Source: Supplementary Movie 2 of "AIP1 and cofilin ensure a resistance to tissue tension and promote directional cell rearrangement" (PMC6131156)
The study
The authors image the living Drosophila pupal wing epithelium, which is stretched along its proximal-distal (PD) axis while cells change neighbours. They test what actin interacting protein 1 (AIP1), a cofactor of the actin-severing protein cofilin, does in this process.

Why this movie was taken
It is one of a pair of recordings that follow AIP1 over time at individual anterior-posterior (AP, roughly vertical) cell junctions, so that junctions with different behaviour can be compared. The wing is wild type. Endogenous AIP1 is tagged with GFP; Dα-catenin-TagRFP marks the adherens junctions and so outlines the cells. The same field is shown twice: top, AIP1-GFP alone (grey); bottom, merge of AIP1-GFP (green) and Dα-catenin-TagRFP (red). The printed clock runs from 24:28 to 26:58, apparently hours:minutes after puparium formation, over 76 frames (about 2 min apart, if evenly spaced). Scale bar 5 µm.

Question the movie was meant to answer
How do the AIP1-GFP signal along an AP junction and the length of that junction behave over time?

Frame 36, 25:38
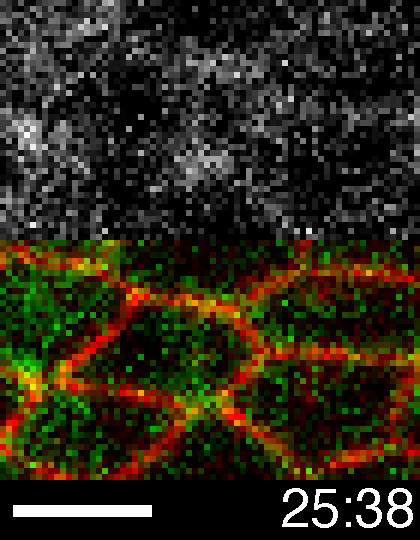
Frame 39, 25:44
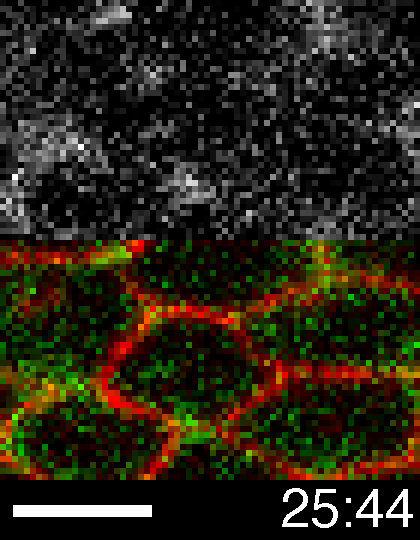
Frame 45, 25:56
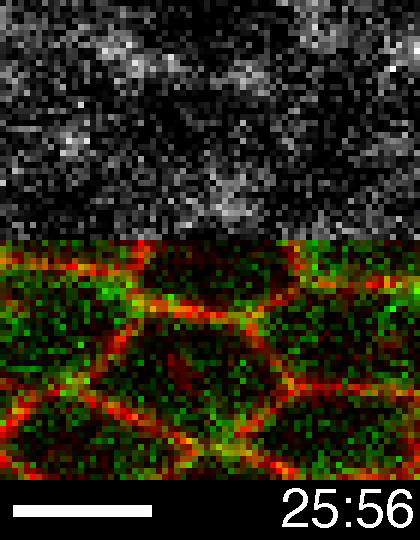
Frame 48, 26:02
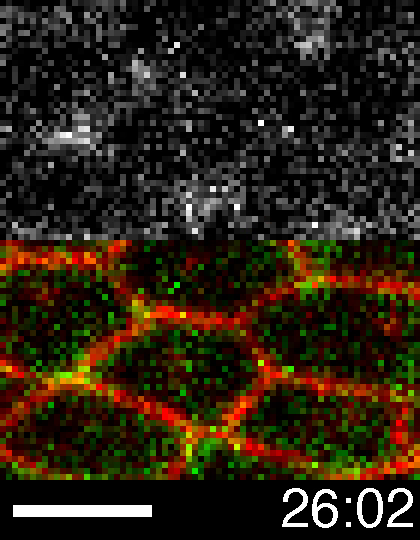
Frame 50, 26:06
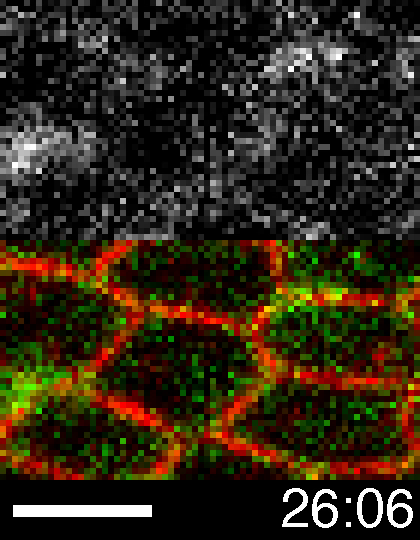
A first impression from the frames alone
AIP1 stays concentrated on new PD contacts for more than an hour after the exchange, starting in a catenin-poor gap. Seen: at 25:36-25:40 Dα-catenin is faint or interrupted across both new contacts, and at 25:36-25:38 AIP1 lies in the gap at the far end. AIP1 then recurs at both sites until 26:58, even as Dα-catenin fills in at the far end and even when the lower contact is open (26:40, 26:48). The background concerns AIP1 along AP junctions, so long retention on PD junctions is not explained by closure alone. Inference: a new junction may stay in an actin-remodelling state long after partners have changed, with adhesion maturing separately. Residual material from closure, vertex crowding or focal depth could contribute.

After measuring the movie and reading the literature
Two stalled new cell contacts keep AIP1
In a living fly wing, two new cell contacts that stayed very short kept high, flickering levels of the actin regulator AIP1 for about 70 minutes or more, while two new contacts that lengthened in the companion movie lost much of theirs.

What counts against the finding comes first. The supposed start in a catenin-poor gap fails at 0 of 2 sites: both were AIP1-rich before the exchange, and in the deepest lower gap AIP1 was low. One of the two contacts also dims in the last 18 minutes or so.

The rest holds. The movie was taken to show a stable AP junction with low AIP1, but two neighbouring junctions in it exchange partners. Each old AP contact shrinks to a point at about 25:26-25:34 and is replaced by a PD contact that persists to 26:58. Both new contacts carry about 75-77 units of AIP1, against 25-32 on long old contacts, and exceed cell-interior noise in nearly every frame while flickering. At 50-70 minutes both are still 2.6-2.8 times other contacts; at 70-90 minutes they are at 1.50 and 2.51.

Shortness explains part of this, since AIP1 is brighter near vertices. Among 23 length-matched junctions in the two movies the two rank first and second, but one AP contact with no visible exchange is close behind. Newness alone is therefore not shown to matter.

The paper already plots slow AIP1 decline on new PD junctions, averaged over 21 exchanges that reach about 3 µm, and describes catenin loss in short remodelling junctions. What is left is narrow: the two contacts here did not elongate, staying near 1.4-1.5 µm, and kept AIP1. In Movie 1, two of two new contacts lengthened and dimmed, to ratios of 1.63 and 1.13 at 50-70 minutes. A stalled contact in a second movie could not be found.

I first favoured dilution by elongation. A direct test divided the evidence: one lengthening contact is better explained by length, the other by time, and in the latter density times length falls late from 233 to 129. Dilution is no longer my preferred cause.

Seen, then, are four contacts: two stalled and bright, two lengthening and dimming. Untested are the cause, its direction and its generality. AIP1-rich actin might hold a contact short; a stalled contact might keep AIP1; or a local tension hotspot older than the exchange might do both. The stalled pair share a cell and only one plane was recorded. Sorting the authors' 21 exchanges by new-junction length at 60 minutes would decide whether retention follows failed elongation.

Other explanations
1. Elongation dilutes AIP1 (my first preference, now weakened). For: Movie 1 contact 1-4, length R2 0.62 vs time 0.48, partial r with length -0.57; density x length near flat after 20 min (185-222). Against: Movie 1 contact 2-5, time 0.44 vs length 0.28, partial r with time -0.49; density x length rises 133 to 233 and then falls to 129 while length shortens. 1 of 2. 15%.

2. Slow timed loss, hidden by noise. For: contact 2-5, the UL-LL interval and its late fall. Against: C-B trends upward. 30%.

3. Local tension or remodelling hotspot, newness irrelevant. For: both sites bright beforehand; T-TR 70. Against: 18 of 23 length-matched junctions are 58 or less. 40%, compatible with the best explanation.

4. Vertex crowding and blur. For: 0.75 µm ends of old contacts read 35-51, middles 12-22. Against: length matching leaves a ~1.6-fold excess. Contributes; as sole cause 15%.

5. Stuttering exchange re-recruiting AIP1. For: C-B short, catenin-poor, earlier reconnections. Against: no return to old partners after f36. 25%.

6. Focus, bleaching or display. Against: weak correlations with mean green (0.14, 0.31) and sharpness (0.19, -0.18); far and low uncorrelated (-0.03); saturation 0.1%; no duplicates. Only one plane is shown. 5%.

These are not exclusive.

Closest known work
Nearest, opened: PMC6131156 (source). Same: AIP1 high at reconnection, slow decline on new PD junctions, catenin loss in short junctions. Left as new: 2 new contacts that stayed short and kept AIP1 about 70 min or more.

PMC11496784 (opened, passages): Coronin-1 rises at reconnecting junctions; cites AIP1 at reconnecting junctions and inside rectangle-shaped myosin cables. The passages read do not discuss stalled contacts. Ikawa et al. 2023, which it cites, was not found and is unread.

Abstracts only: PMC4775222 (new interfaces elongate in pulses), PMC5703647 (length fluctuations drive exchanges), PMC11500814 (model of stable fourfold vertices); AIP1 is not mentioned in the abstracts as shown.

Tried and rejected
- AIP1 starting in the catenin gap: 0 of 2 sites.
- Dilution by elongation as the general mechanism: supported in 1 of 2 lengthening contacts, opposed by the other, where time explains more and density x length falls late. Withdrawn as preferred cause.
- Constant total AIP1 from closure: rejected; density x length rises early in both Movie 1 contacts, and stalled contacts hold only ~105-110.
- Length or vertex effect alone: leaves a ~1.6-fold excess, though T-TR is nearly as bright.
- Focus or brightness drift: rejected.
- No decay at both sites: narrowed; UL-LL dims after ~70 min.

